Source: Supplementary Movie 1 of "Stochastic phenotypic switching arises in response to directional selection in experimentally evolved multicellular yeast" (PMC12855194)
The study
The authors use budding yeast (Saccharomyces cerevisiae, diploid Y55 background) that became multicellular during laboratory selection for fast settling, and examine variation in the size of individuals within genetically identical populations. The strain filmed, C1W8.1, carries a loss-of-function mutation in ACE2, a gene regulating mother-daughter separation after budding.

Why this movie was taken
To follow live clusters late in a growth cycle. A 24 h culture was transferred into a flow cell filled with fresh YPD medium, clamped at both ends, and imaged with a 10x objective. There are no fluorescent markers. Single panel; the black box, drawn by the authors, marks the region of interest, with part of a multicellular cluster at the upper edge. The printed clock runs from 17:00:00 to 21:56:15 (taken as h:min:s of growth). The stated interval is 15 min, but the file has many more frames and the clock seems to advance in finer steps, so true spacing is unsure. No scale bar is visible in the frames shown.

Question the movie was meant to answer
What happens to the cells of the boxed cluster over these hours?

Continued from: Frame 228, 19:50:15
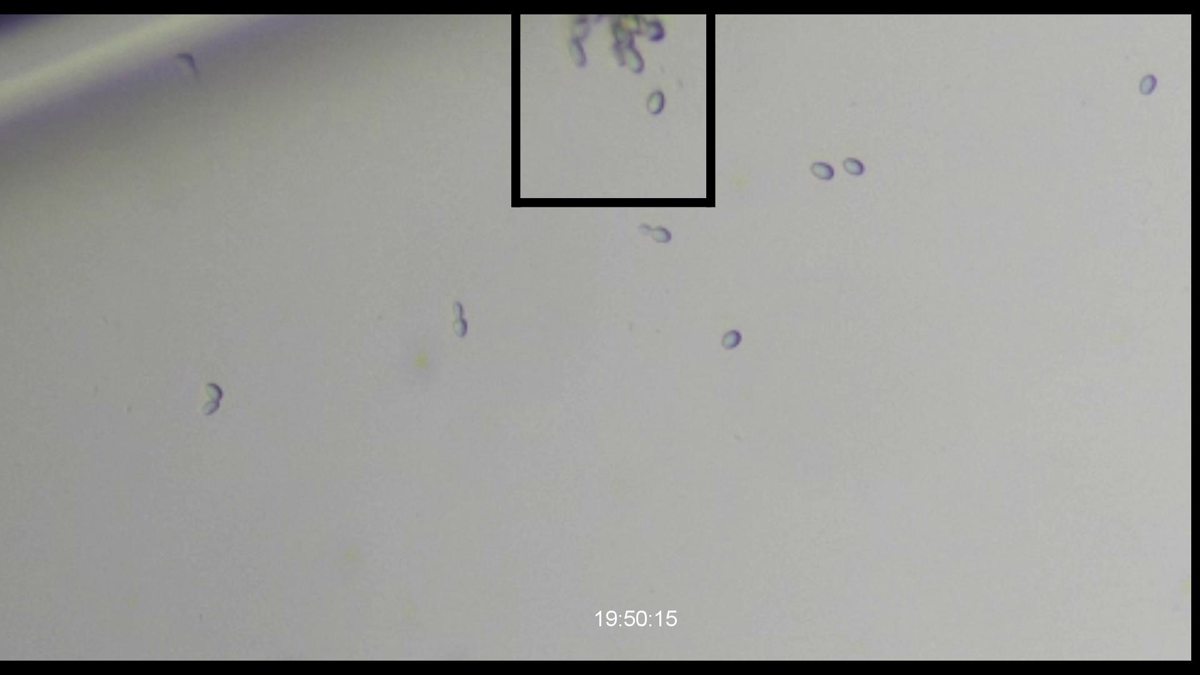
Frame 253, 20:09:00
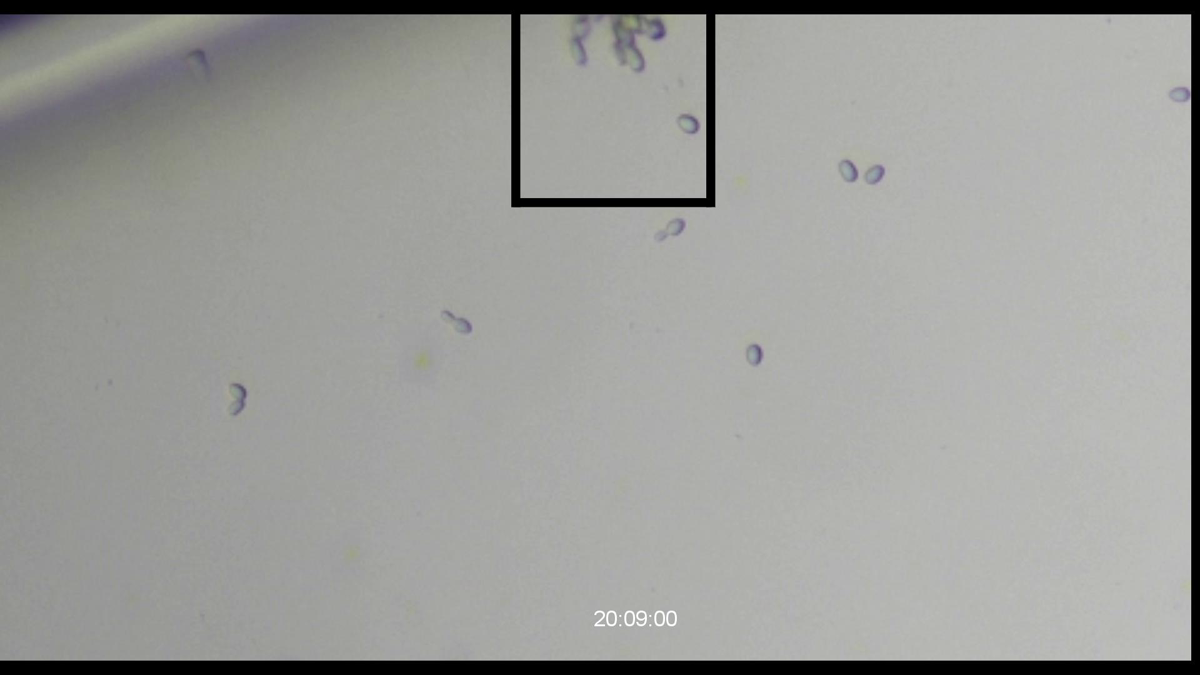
The boxed cluster keeps its remaining attached cells, with the same chain tips and no clear new bud, while its second propagule turns and is carried away toward the edge of the box. The separation has therefore lasted, and the fainter cell exposed beside the longest branch stays in place.

The two lone cells beyond the box are informative. They stay close but turn independently, so proximity and shared flow, not a septal link, hold them together. One is probably the propagule released near 18:16. Neither shows a clear bud nearly two hours later, although a freed cell no longer faces crowding inside a cluster. Crowding alone therefore does not explain the lack of budding. Depleted nutrients across the chamber could, but so could a state of the small groups themselves: in another film of this strain, tiny groups did not enlarge after about the first two hours while clusters beside them kept growing for many hours.

As the cell nearest the box turns, its extension ends in a small, rounded body behind a narrow neck. That favours a stalled bud or a small attached daughter over leftover wall.

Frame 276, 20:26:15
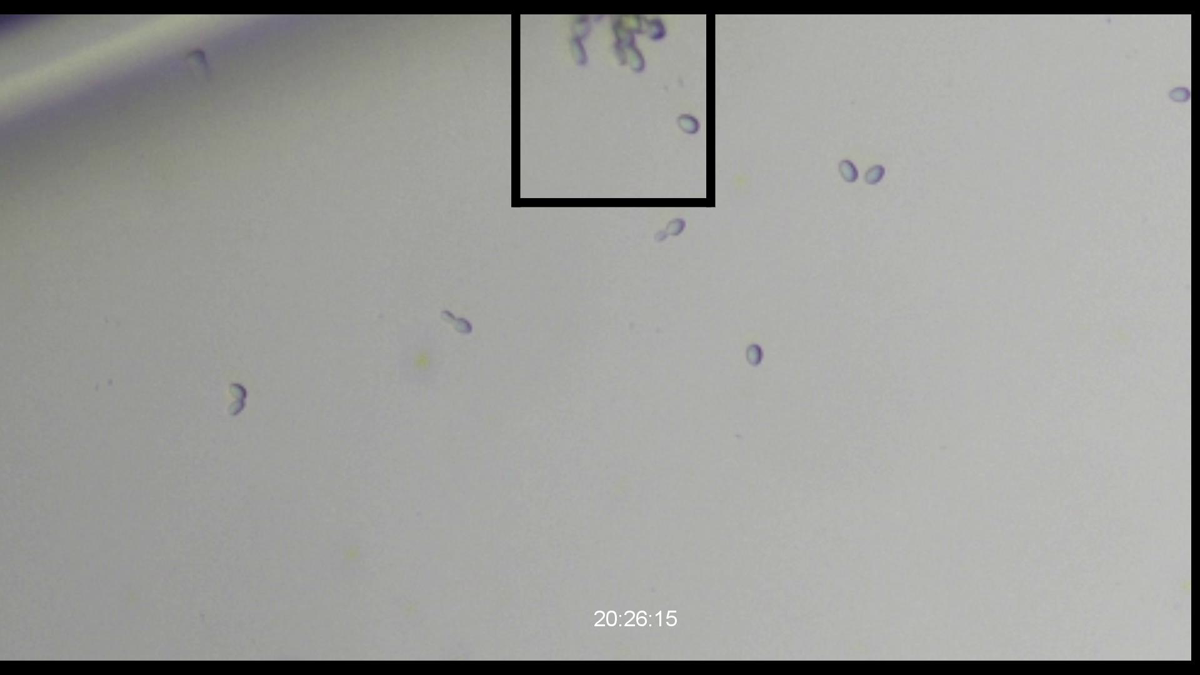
The yeast show no resolvable biological change over this interval. The boxed cluster keeps the same chains and tip cells, its second propagule stays at the same distance, and neither attached nor free cells gain a bud. The loose cells are the control here: they have drifted and turned at every earlier step, yet now none moves or rotates at all. This is therefore probably one recorded image held while the clock runs, not a true pause in flow or growth.

These 17 minutes should not be added to the case for slow or arrested division, nor counted as evidence that the remaining septal links are stable. The small body behind the narrow neck on the cell nearest the box is likewise the same single view as before, so choosing between a stalled bud and a small attached daughter must wait until that cell turns again.

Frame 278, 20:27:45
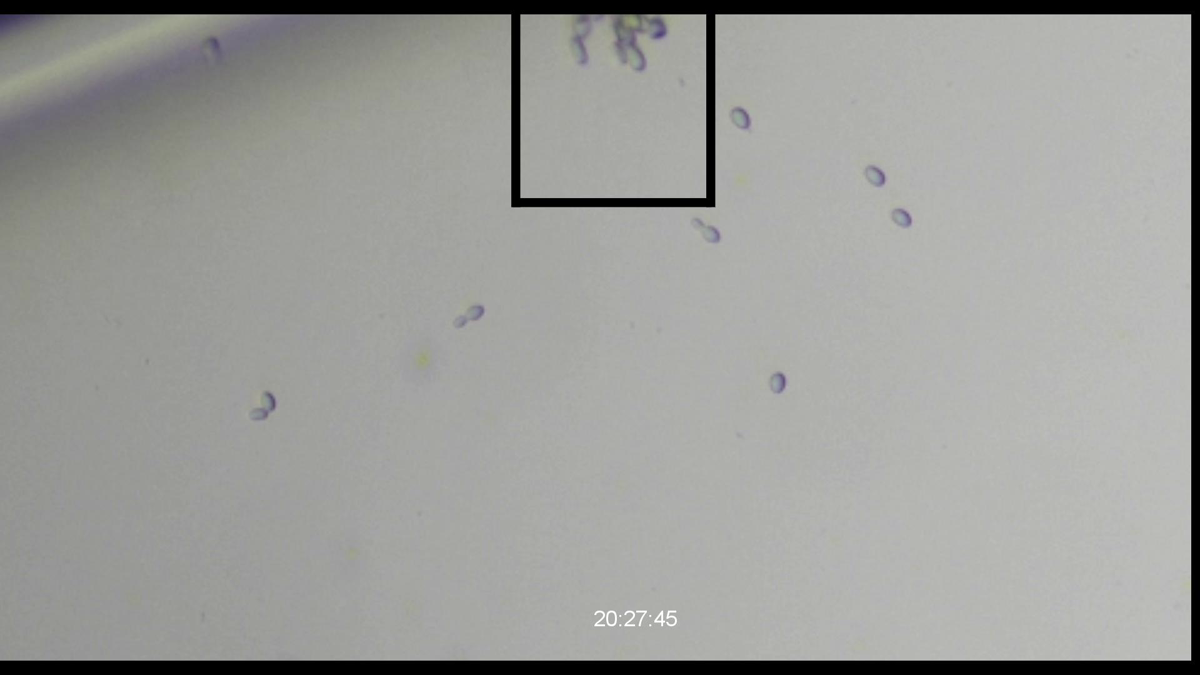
The boxed cluster keeps its chains joined, with the same tip cells and no clear new bud, while the free cells drift and turn again. That resumption supports reading the previous interval as one held image rather than a pause in the chamber. The propagule shed near 19:50 has now left the box. Like the earlier one, it is being dispersed by flow, and no further cell has come free from the visible branches.

The two lone cells beyond the box have roughly doubled their spacing, confirming that no septum joins them. By contrast, three small groups swing round with both members attached.

The cell nearest the box still shows a small, rounded body behind a narrow neck after about a quarter turn, which argues against tilt alone. The two drifting pairs also look unequal in size. These may be mothers with small daughters: newborn yeast must normally grow before budding, so scarce nutrients could hold them small while the undigested septum keeps them attached.

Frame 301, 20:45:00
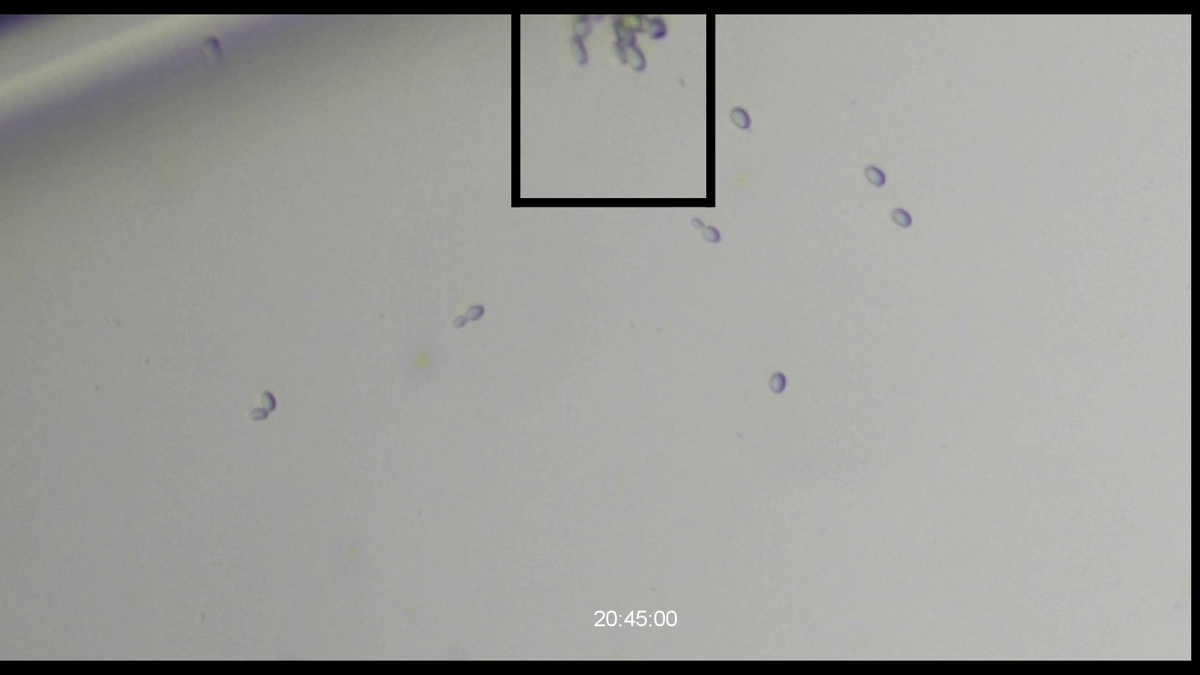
The yeast show no new biology here. The boxed cluster keeps the same chains and tip cells, no cell gains a bud, and the free cells, which drift and turn at every real step, hold exactly the same positions and orientations. This is therefore probably another single image held while the clock runs, so it says nothing more about division or septal strength.

The repeated holds do affect the growth argument. The picture has renewed about once every 18 to 19 clock minutes, roughly eleven times since 17:00. If the stated 15 min spacing is right, the cells have really been followed for nearly three hours rather than almost four, so my earlier elapsed times for slow division were probably somewhat too long. Even so, that would usually allow at least one division in rich medium, and the lone cells, unobstructed by neighbours, still show no clear bud. Slow cycling or arrest remains likely, though its cause is untested.

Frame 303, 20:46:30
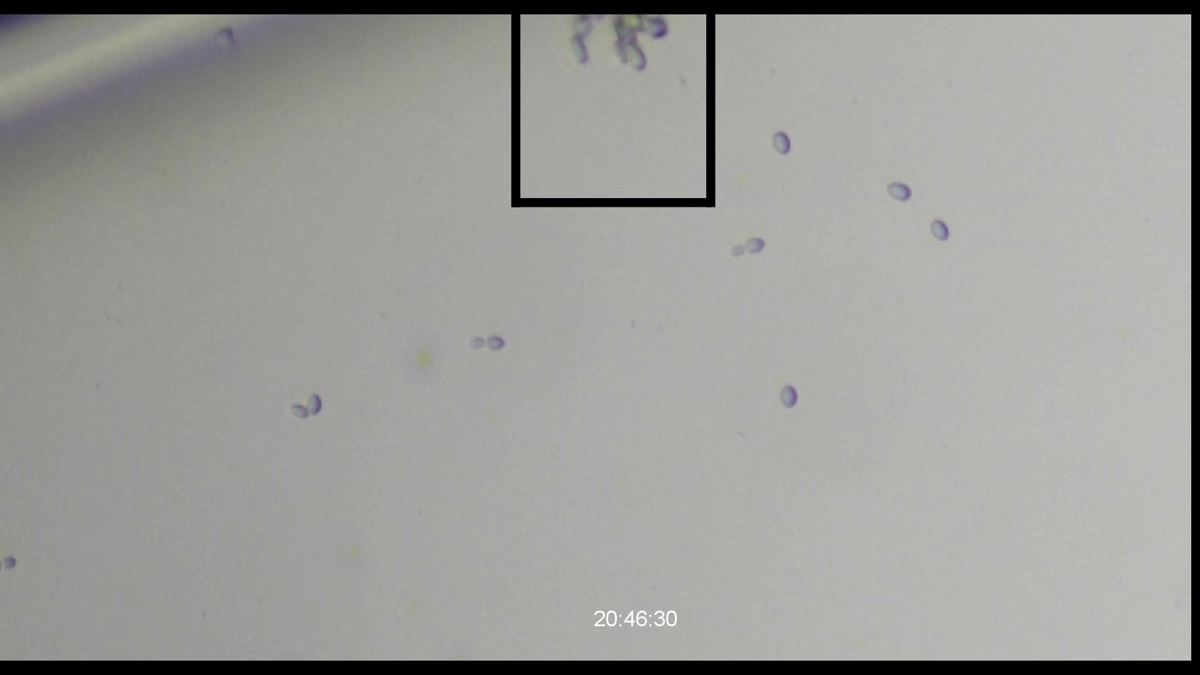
The boxed cluster again keeps its attached cells: the same chain tips remain, none shows a clear new bud, and no cell has come free. The loose cells drift and turn again, so this is a real step, and it adds roughly one more imaging interval without visible division.

The three small groups swing round with both members attached. In the one nearest the box, the smaller member now looks rounded, with a sharp constriction behind it. Its repeated appearance as a distinct small body favours a daughter or large stalled bud over leftover wall, but without a septum marker the two cannot be told apart. Another probable pair enters from the far edge; its parent is unseen.

The two lone cells beyond the box turn independently and separate slightly further. The single cell below now moves least, though it moved farthest near 19:50, so drift distance reflects changing local flow, not how cells are attached.

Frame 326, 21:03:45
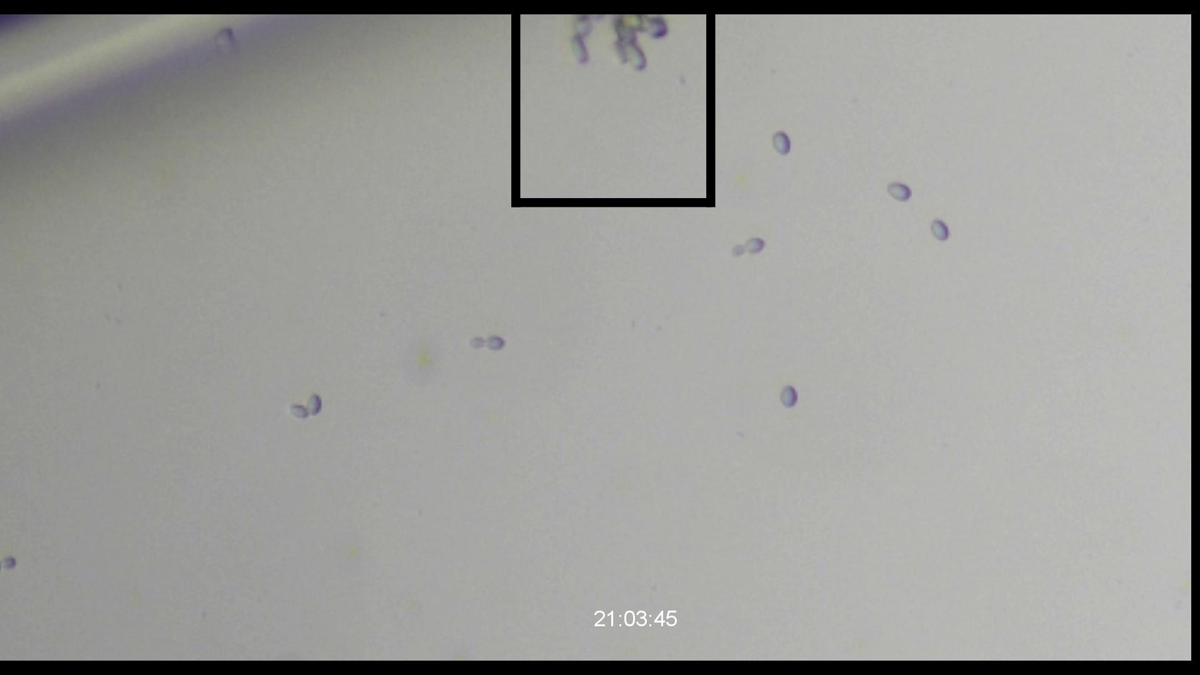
The yeast show no resolvable biological change here. The boxed cluster keeps the same chains and tip cells, releases no cell and gains no clear bud, but the loose cells also keep exactly the same positions and orientations, although they drift and turn at every real step. This is therefore probably another single image held while the clock runs, and it adds nothing to the case for slow or arrested division or for the strength of the remaining septa.

The view does allow one correction. In the pair farthest from the box, the two members, joined at an angle, look similar in length, so the unequal sizes I read there at 20:27 were probably partly tilt. A small, stalled daughter remains plausible for the group nearest the box, whose second member is still clearly smaller, but not as a general rule for all the pairs.

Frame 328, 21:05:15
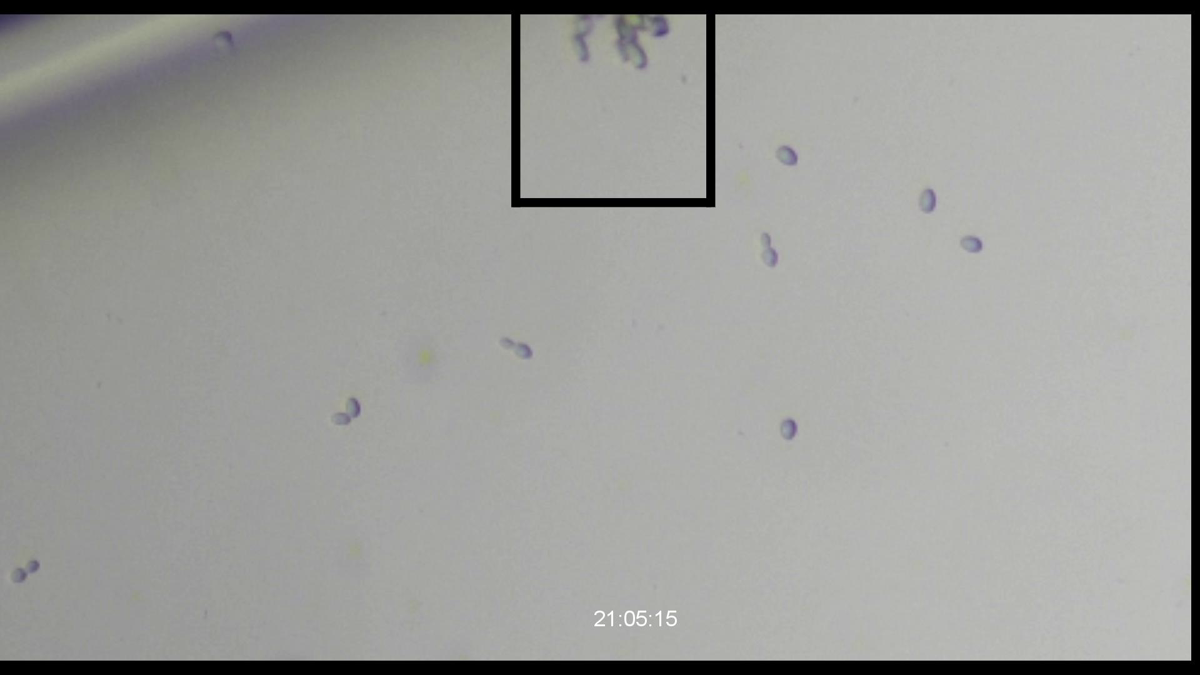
The boxed cluster again keeps its attached cells, with the same chain tips, no release and no clear new bud. The free cells turn and drift once more, so this is a real step, adding one more interval, roughly three and a quarter hours in all if images are 15 min apart. The free cells, including the second propagule shed near 19:50, still show no clear bud, so slow cycling or arrest remains the best reading.

The group from the far edge is now fully in view as two joined, similar-looking rounded cells, confirming it as a pair. The pair joined at an angle swings round and stays bent, so its link behaves as a fairly stiff junction, as expected of shared wall.

In the group nearest the box, the smaller member now looks elongated rather than rounded, so the earlier round shape was partly tilt. It is still narrower than its partner, which fits a small daughter or stalled bud, but one changed view is not evidence of growth.

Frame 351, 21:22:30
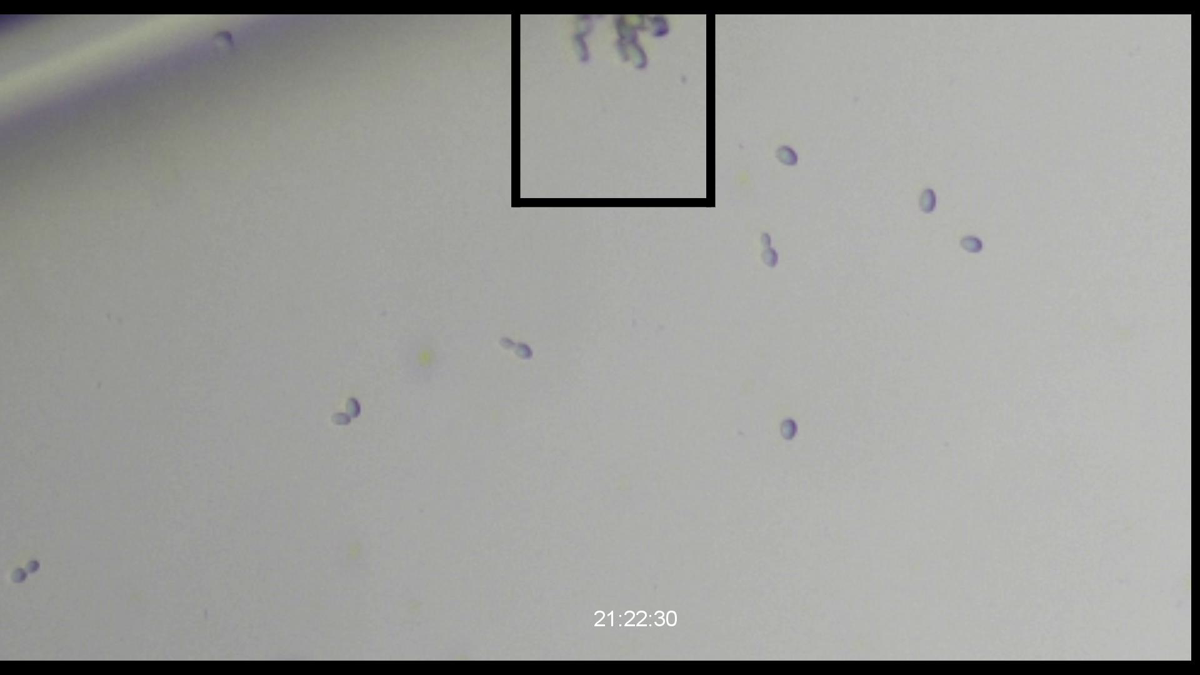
The yeast show no resolvable biological change over this interval. The boxed cluster keeps the same chains and tip cells, with no release and no clear new bud. The loose cells, which drift and turn at every real step, also hold exactly the same positions and orientations. This is therefore probably another single image held while the clock runs, and these 17 minutes add nothing to the case for slow or arrested division or for the strength of the remaining septa.

The evidence for the boxed cluster thus stands where it did: one end cell lost from the longest chain near 18:16, a second lost from the neighbouring chain near 19:50, and otherwise intact mother-daughter links where they can be seen. The smaller members of the two groups nearest the box appear in the same single view as before, so whether they are small daughters or stalled buds has to wait until those groups turn again.

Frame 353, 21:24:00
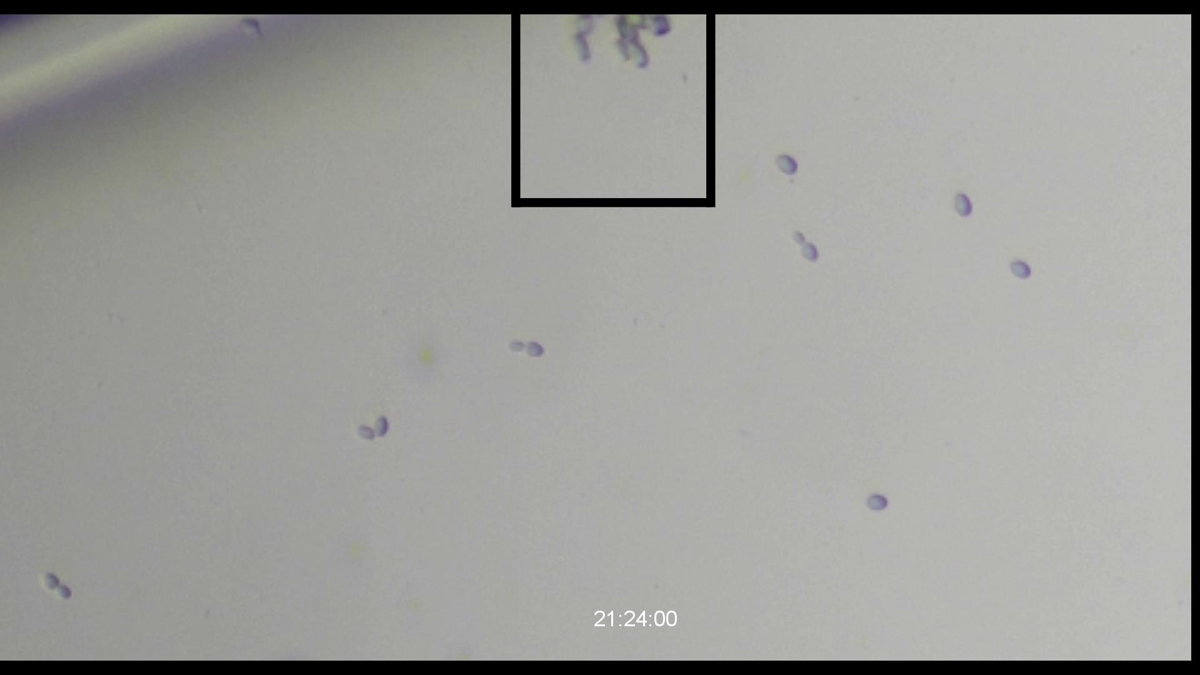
The boxed cluster keeps its attached cells: the same chain tips remain, none has gained a clear bud and no cell has come free. The free cells drift and turn again, so this is a real step, about three and a half hours in all if images are 15 min apart. The lone cells, including the propagule shed near 19:50, still have unbudded outlines, so slow cycling or arrest remains the best reading.

All four small groups stay joined. The pair from the far edge swings about a quarter turn and the angled pair stays bent, as expected of a persistent septum. In the two groups nearest the box, the smaller member remains clearly smaller than its partner after turning, which supports a small daughter or stalled bud over tilt alone, with no obvious growth.

The two lone cells farthest from the box separate further. The second propagule barely moves while the single cell below travels farthest, probably reflecting uneven flow or differences in depth.

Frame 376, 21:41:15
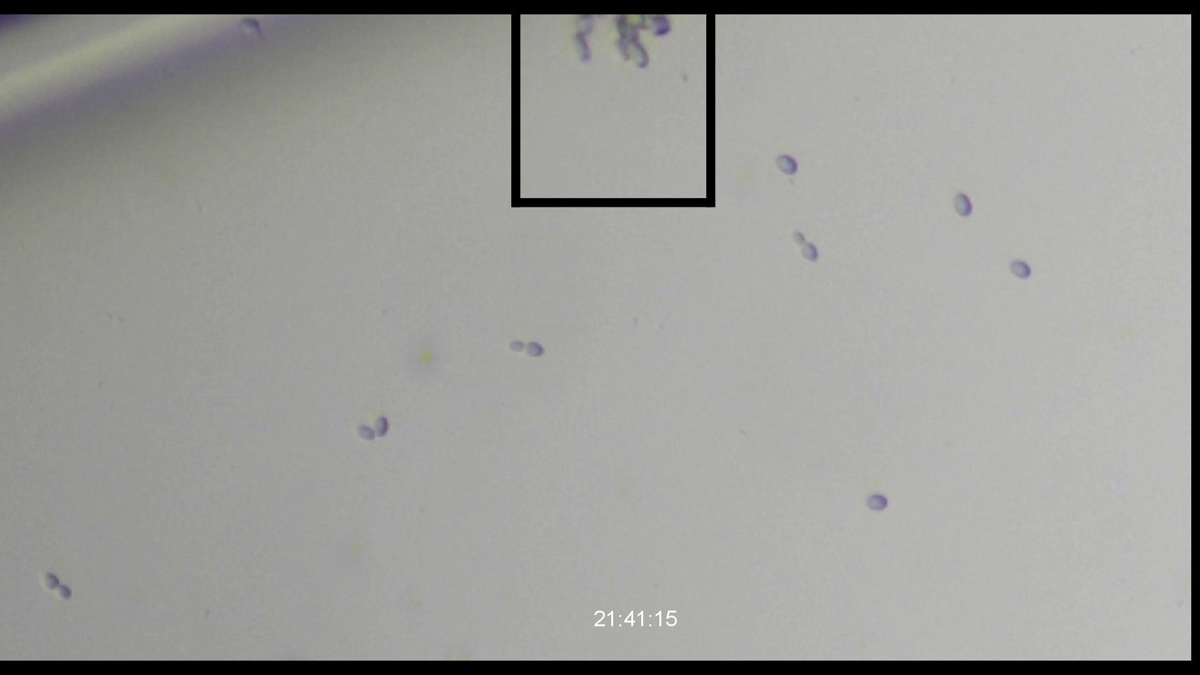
The yeast show no resolvable biological change over this interval. The boxed cluster keeps the same chains and tip cells, with no release and no clear new bud. The loose cells, which drift and turn at every real step, hold exactly the same positions and orientations, so this is probably another single image held while the clock runs. These 17 minutes therefore add nothing to the case for slow or arrested division, or for how long the undigested septa last.

The observed time stays at about three and a half hours if images are 15 min apart. Within it, the boxed cluster has visibly lost two end cells, one from each of two neighbouring chains. Shedding of single cells is thus the only change in the cluster that the movie supports so far. Whether nutrient depletion, or something else, keeps both attached and free cells from budding remains untested.

